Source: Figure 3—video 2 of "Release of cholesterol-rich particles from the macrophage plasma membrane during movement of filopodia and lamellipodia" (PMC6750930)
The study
Earlier work found ~30-nm particles, derived from the plasma membrane, on the surface around cultured mouse macrophages. The authors combine live imaging, scanning electron microscopy (SEM) and NanoSIMS (isotope imaging) to ask how the particles arise and what cholesterol they contain.

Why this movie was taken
It records one cell's behaviour before the same cell was incubated with a 15N-labelled cholesterol-binding protein, fixed, and imaged by SEM and NanoSIMS. The cells are RAW 264.7 mouse macrophages, with no drug treatment described, on iridium- and poly-D-lysine-coated gridded glass in medium with 10% FBS. Greyscale, single panel, no fluorescent marker described; the contrast method is not stated (probably transmitted light). 20× objective, 37°C, 5% CO2. One image every 5 min; the caption says the final 15 h of a 24-h recording, though the file has only about 136 distinct frames, fewer than expected. No clock or scale bar is visible in the first and last frames. The white dashed box marks the region later imaged by SEM; any white arrows are the authors' pointers.

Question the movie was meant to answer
How do the cell and its edges behave before fixation, particularly in the boxed region?

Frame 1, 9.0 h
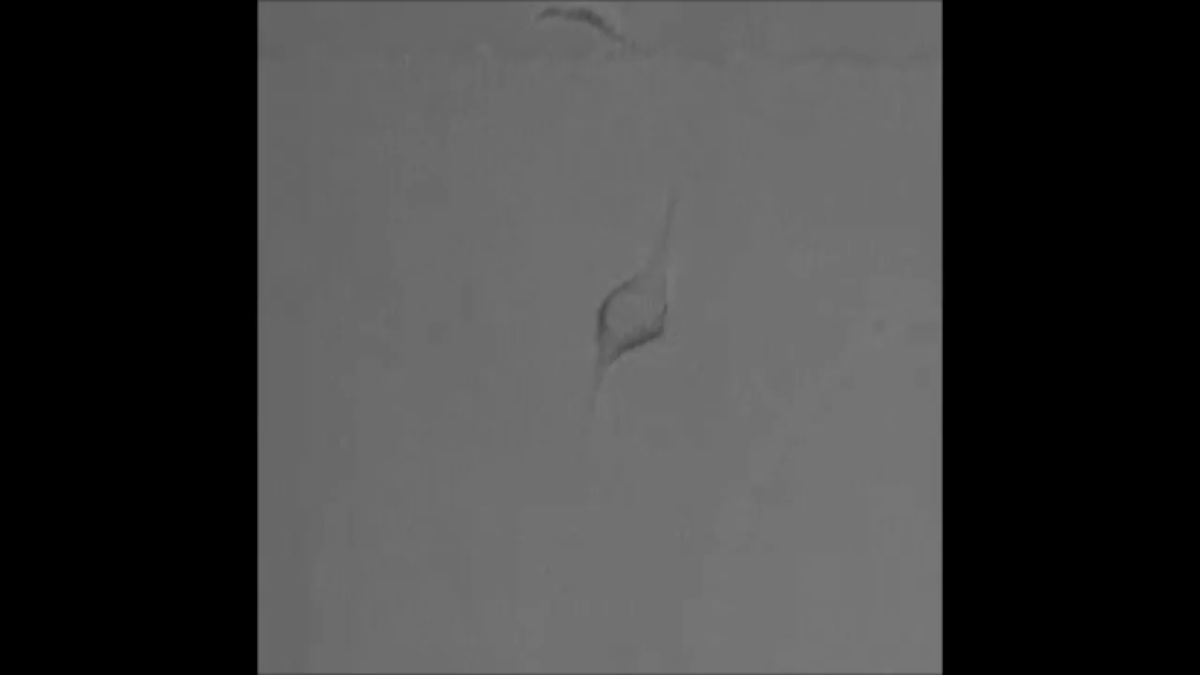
A RAW 264.7 macrophage holds onto its substrate by balancing two actin-based activities. Branched actin pushes thin lamellipodia outward and integrin-based adhesions anchor them, while myosin II pulls the trailing membrane in. Here the cell sits on poly-D-lysine, a positively charged coat that also binds negatively charged membrane directly, so retracting edges may be held back by more than integrins. The plasma membrane carries much of the cell's cholesterol, part of it in an accessible pool that cholesterol-binding proteins can reach. The experiment logs where this cell's edges advance and withdraw, so that particles later found on the glass can be matched to that history. If retraction leaves membrane behind, particles should lie where the cell has been; if they were secreted and drifted, they need not.

At this point the macrophage is stretched between two opposite poles. It has a thick body, a long tapering process at one end and a shorter, fainter one at the other, a shape that suggests tension between two anchored ends. Which end leads cannot be told from one frame, and the faint process could be a protrusion or a retracting tail. No neighbour touches it, so its edges are free to move. The 30-nm particles are far below this objective's resolution.

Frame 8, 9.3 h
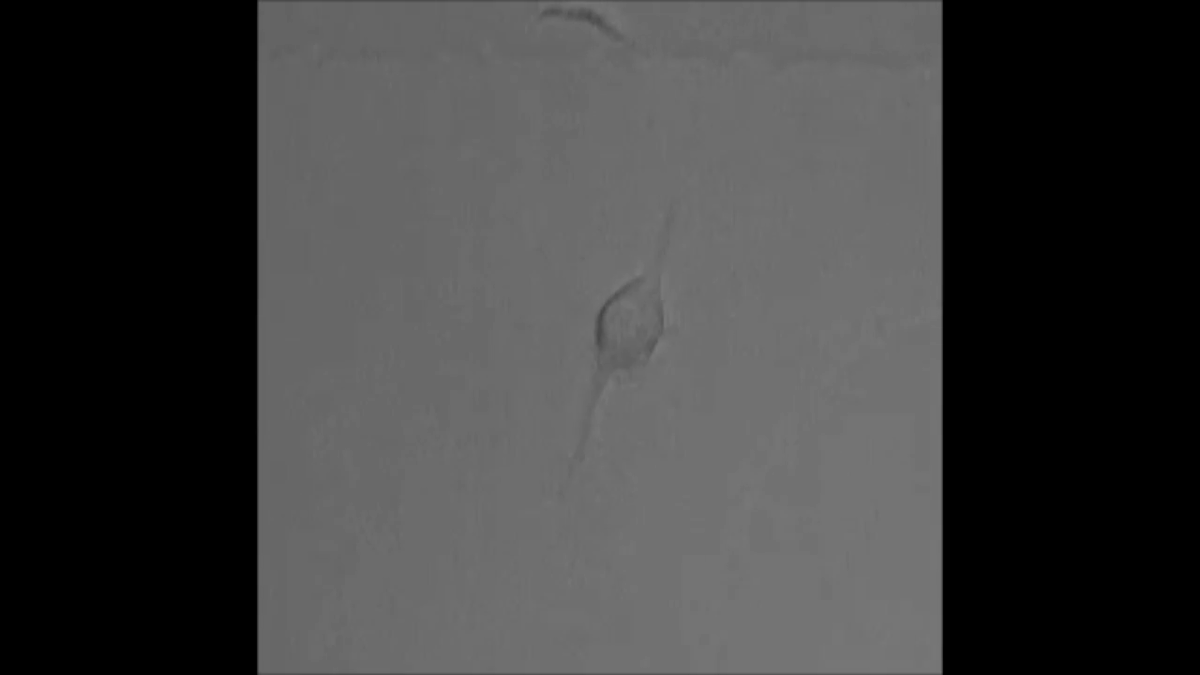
The macrophage stays anchored at both poles while the side of its body next to the second process changes shape. That margin was taut, dark and nearly straight; by 9.3 h it is rounded, fainter and slightly ragged. Fading contrast suggests a thinner, less steep edge, as if branched actin were pushing out a small lamellipodium there. Local relaxation of myosin tension could also let it bulge, and these frames cannot separate the two.

The second process now reads as a long, thin extension about as long as the first. It appeared at nearly full length within one 5-min interval, very fast for macrophage protrusion, so it was probably already there but too faint to resolve; my earlier "shorter" may be wrong. The first process briefly shows a small splayed tip, perhaps an adhesive foot or ruffle, but in one frame only. With the body barely displaced, there is no net migration yet and no clear retraction that could leave membrane behind.

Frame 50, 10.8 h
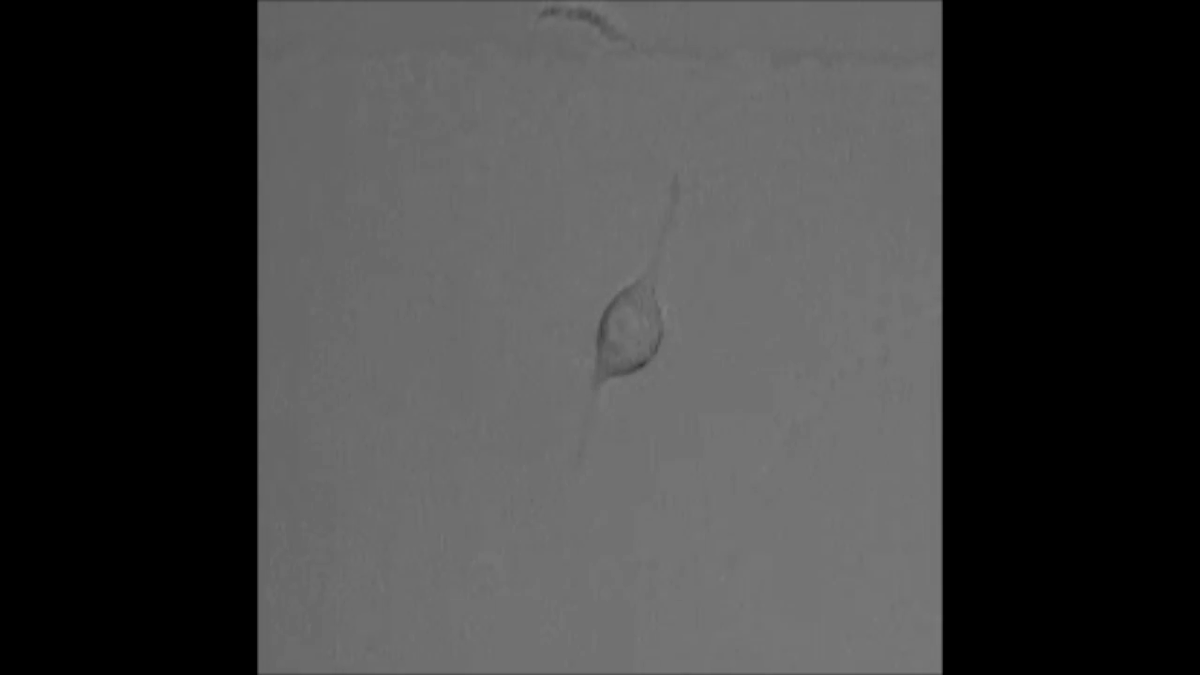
The macrophage gives up its tentative lamellipodium and draws its cytoplasm back into a compact body while both poles stay attached. The ragged margin beside the second process is smooth and dark again by about 9.8 h, so the earlier spread did not become net migration. Myosin II contraction of the cortex probably restored the rounded edge, and its darkening suggests a thicker, steeper margin.

The second process, away from the grid line, thins and at times fades to little more than a tether, with an abrupt junction at the body. Its far end stays in place and shows as a small dark patch at 10.1 h and again near 10.7 h, when the shaft leading to it is hard to follow. An adhesive foot on a thin process would look like this, so the pole is probably losing shaft volume rather than letting go. It could be an early retraction fibre, a candidate for leaving membrane behind, but no detachment is visible.

The first process shows its splayed tip repeatedly until about 10.0 h, so my "one frame only" was too cautious: this too is probably a dynamic adhesive foot, which then narrows.

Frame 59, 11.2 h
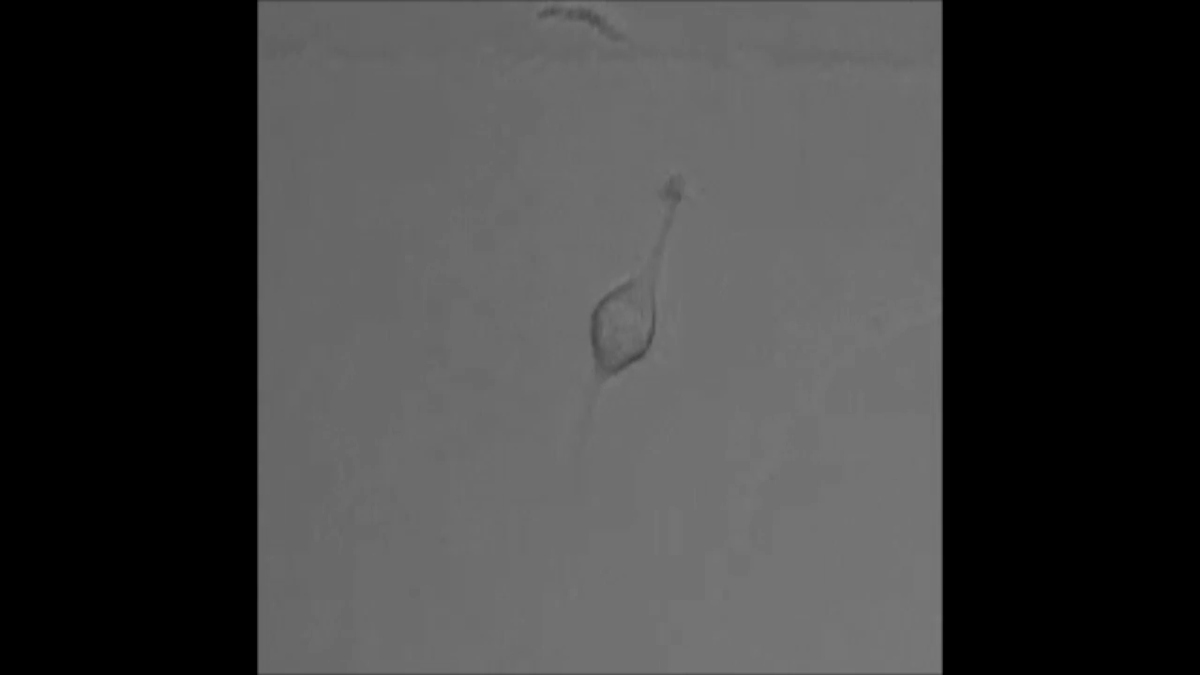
The macrophage re-expands the adhesive foot on its first process, the one toward the grid line, probably through a burst of branched actin at an anchored tip. The tip is a bare point at 10.8 h, splays by 10.9 h and has become a broad, dark pad by 11.2 h, without moving farther from the body. This second cycle of spreading supports a lasting attachment that is repeatedly remodelled. The shaft also becomes more distinct, consistent with cytoplasm entering it or with a thicker actin core.

The body shifts slightly sideways. Its bulging flank flattens into line with the first process, as expected if tension along that side rises, though cortical contraction alone could do the same.

The second process remains faint but attached. It sharpens at 11.0 h, with a small dark tip, then fades again, so my idea that it was steadily losing volume is weakened. No detachment or membrane left behind is visible.

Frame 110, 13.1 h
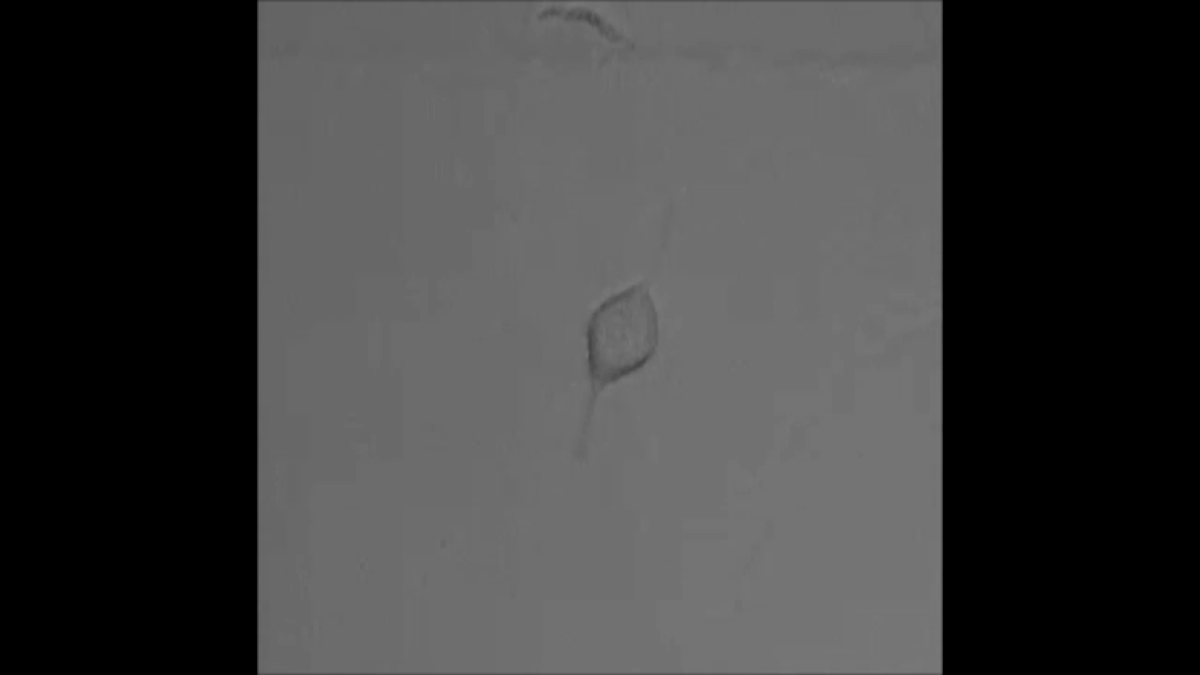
The macrophage dismantles the adhesive foot on its first process and shifts its visible support toward the opposite pole. The foot still stands at 11.4 h, is a narrow tip by 11.5 h and is nearly gone by 11.8 h. Local loss of branched actin, with cytoplasm drawn back by myosin II, would explain this. My earlier "lasting attachment" now looks too strong.

The shaft outlasts its foot: it can still be followed from the body to the old tip at 12.6–12.7 h. From 12.8 h its base fades and the body ends in a blunt corner, leaving a strand along the same path that weakens by 13.1 h with no visible link. This is the best candidate so far for membrane held on the glass during withdrawal. A link too thin to resolve could remain, so detachment is not shown.

The body rounds up until about 12.4 h, then becomes angular again as if tension returns. The second process becomes more distinct without lengthening, consistent with cytoplasm or actin refilling an anchored extension. The body barely moves, so this is redistribution rather than migration.

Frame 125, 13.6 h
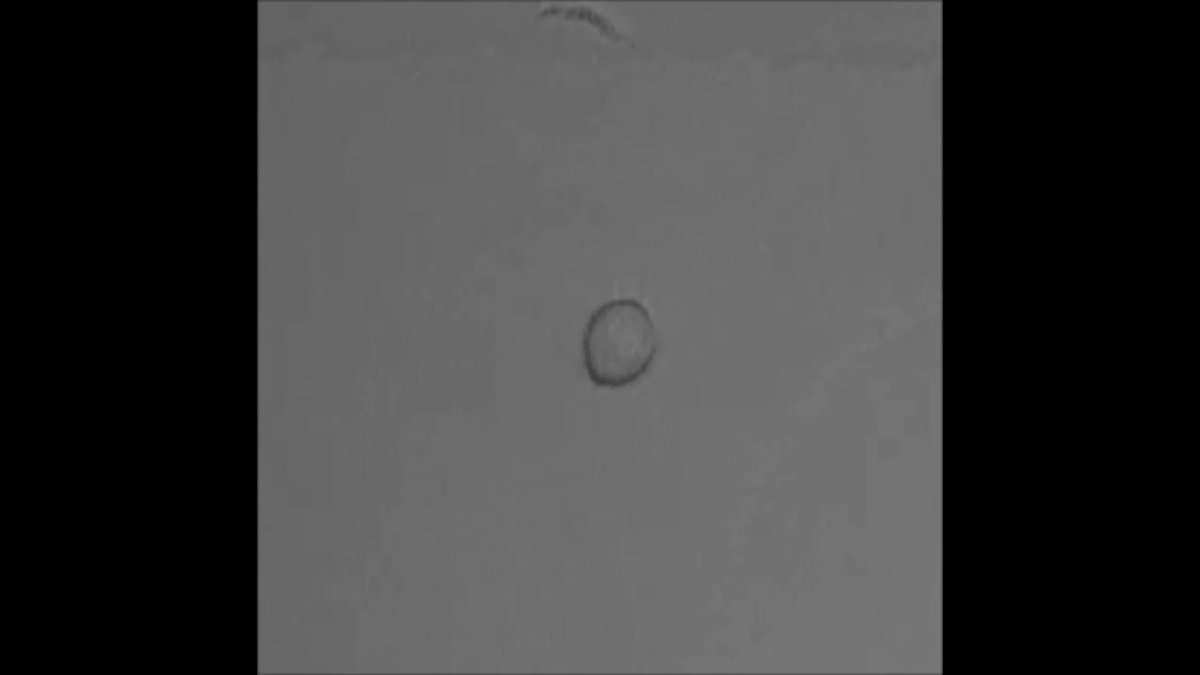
The macrophage withdraws its one remaining long process and rounds up within about half an hour. The second process fades at 13.2 h, is a short spike by 13.3 h and a stub by 13.4 h, and is gone by 13.5 h. At the opposite corner, already parted from its old strand to the eye, a brief spike at 13.3 h also disappears. The body hardly moves although its two poles fail one after the other, so neither process was probably pulling hard by then, or adhesion under the body still held it.

The smooth, dark outline all around suggests a taller cell with a steep, evenly contracted cortex. Adhesion disassembly plus RhoA–myosin II contraction would produce this. Entry into mitosis is a strong candidate, but no chromosomes or cleavage are visible, and stress or simple de-adhesion remain possible.

The strand beyond the first process is no longer visible, weakening my idea that it was membrane left on the glass. In other cells, rounding leaves fine retraction fibres; any here are too thin to see.

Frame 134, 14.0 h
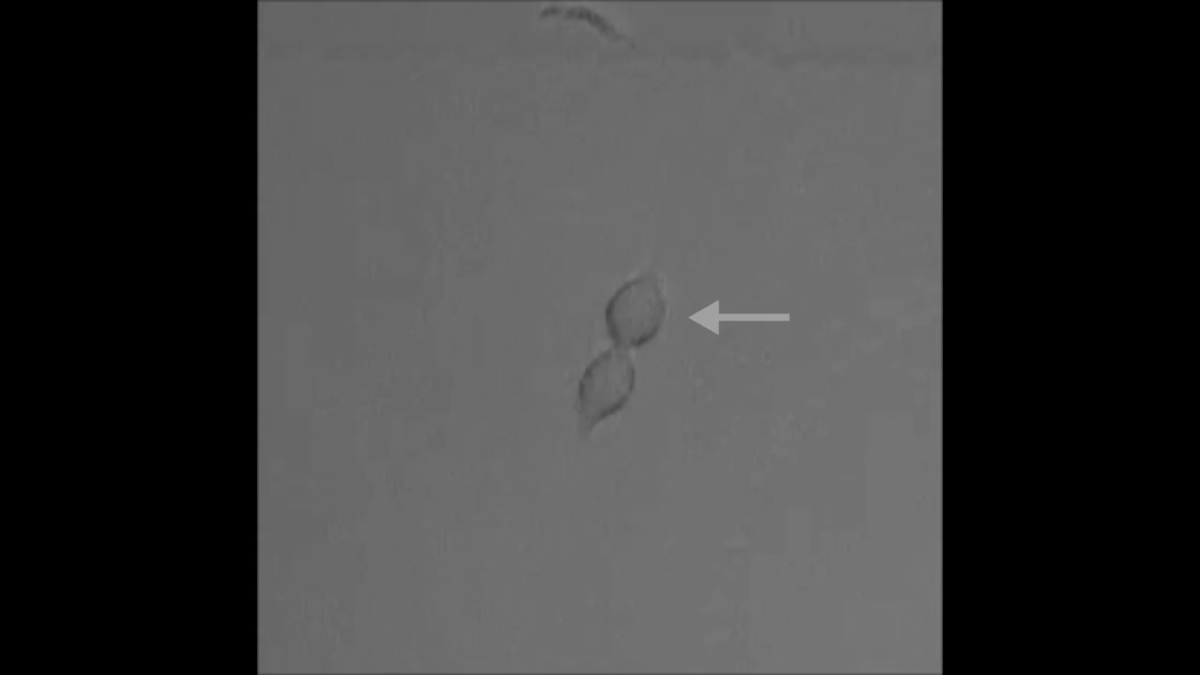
The macrophage divides, which settles the earlier question: the rounding was mitotic, not stress or simple de-adhesion. The single round cell at 13.6 h is cleaved into two lobes by 13.7 h, with the notch deeper on one flank, and there are two similar-sized daughters by 13.8 h. Furrowing therefore takes no more than two imaging intervals, about 10 min if images are 5 min apart. An actin–myosin II ring, positioned by RhoA signals from the anaphase spindle, would drive this; spindle and chromosomes are not visible.

By 14.0 h the daughters have pulled apart to a narrow neck, probably the intercellular bridge, so abscission is not shown. Both grow pointed outer ends, and the daughter farther from the grid line extends a short tail. This polar re-spreading probably reflects renewed adhesion and actin protrusion, whose traction could help stretch the bridge. They point toward and away from the grid line, roughly as the old processes did. In other cells, retraction fibres guide the spindle, and daughters re-spread along them into the mother's footprint [PMC7614879]; that is a guess here, because no fibre was visible on the rounded cell.

The authors' arrow marks the daughter nearer the grid line.

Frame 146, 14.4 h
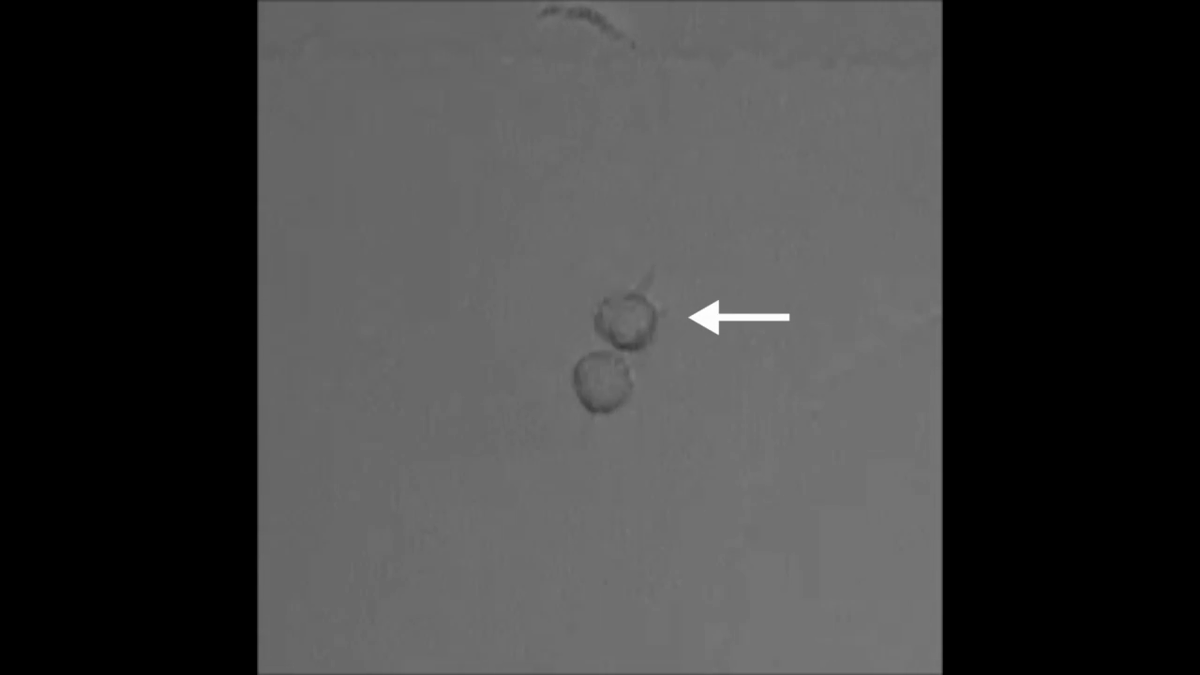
Both daughters withdraw their pointed ends and round up again, so the re-spreading I described at 14.0 h was premature. By 14.2 h each has a smoother outline. The tail of the daughter farther from the grid line narrows to a thread, clearest at 14.3 h and invisible by 14.4 h. That thread is a good candidate retraction fibre, but whether it was reabsorbed, broke or stayed on the glass cannot be seen. Loss of the outer anchors under cortical actomyosin tension could explain why the daughters end closer together; abscission remains unresolved.

The arrowed daughter roughens at 14.3 h, probably through blebs or ruffles as its cortex is remodelled. By 14.4 h it has a short, tapering process toward the grid line and a smaller nub beside it. The process tip lies near where this cell's pole stood at 14.0 h, so it may be membrane still anchored there; but the pole looked smooth at 14.2 h, so a new actin-driven protrusion is equally possible.

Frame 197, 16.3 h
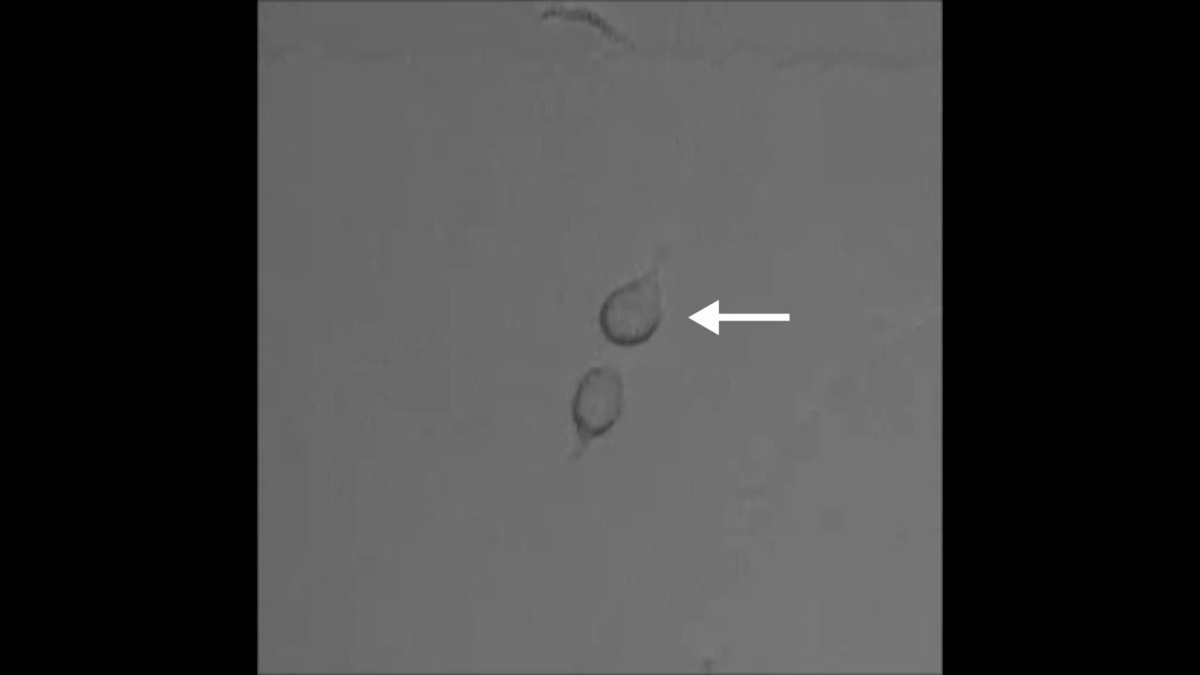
The two daughters separate and begin to regain polarity, each pulling away from the other through an outer process. They stay round and in contact until 15.0 h. A gap opens by about 15.3 h and widens by 15.7 h, as the daughter farther from the grid line moves off and becomes oval. No link is visible across the gap, so abscission is likely, but a bridge too thin to resolve could remain.

That daughter keeps a faint thread at its outer pole from 15.0 to 15.4 h, so the one I called invisible at 14.4 h may have persisted on the glass. A thin tail lies along nearly the same path by 15.7 h, thickens at its base by 16.0 h and is a tapering process by 16.3 h. Cytoplasm and actin may be refilling this anchored fibre, though fresh protrusion is possible.

The arrowed daughter's process thins as the cell shifts toward it by 15.3 h, but a faint strand stays at the same place until about 15.9 h. It darkens at 16.2 h as the body tapers the same way, suggesting that the cell reuses this attachment and regains traction along the old axis.

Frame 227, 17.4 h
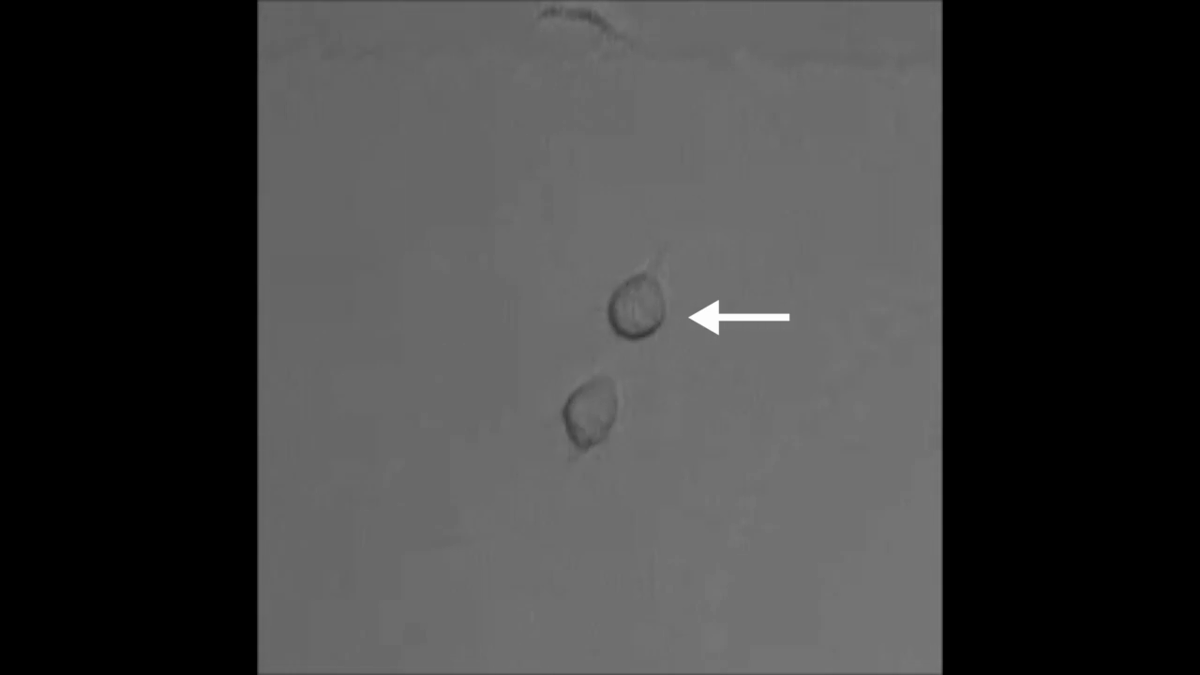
Both daughters probe outward through their outer poles and drift slowly apart, but neither holds a stable extension. The daughter farther from the grid line retracts its tail almost entirely by 16.7 h, regrows it by 16.9 h, broadens it by 17.2 h, then loses most of it by 17.4 h. Alternating actin protrusion and myosin II withdrawal at a weakly anchored pole would explain such rapid cycling. The regrown tip reaches slightly beyond its 16.3 h position, so simply refilling the old fibre, as I suggested earlier, cannot be the whole explanation. The clear gap between the daughters widens, further supporting abscission.

The arrowed daughter sharpens its process at 16.5 h, thins it to a thread, then rounds up by 17.4 h, with only a faint strand still projecting toward the grid line. Its cytoplasm has probably withdrawn around a tether still stuck to the coat. Repeated withdrawal along one track could leave membrane there, but no detached remnant is visible.

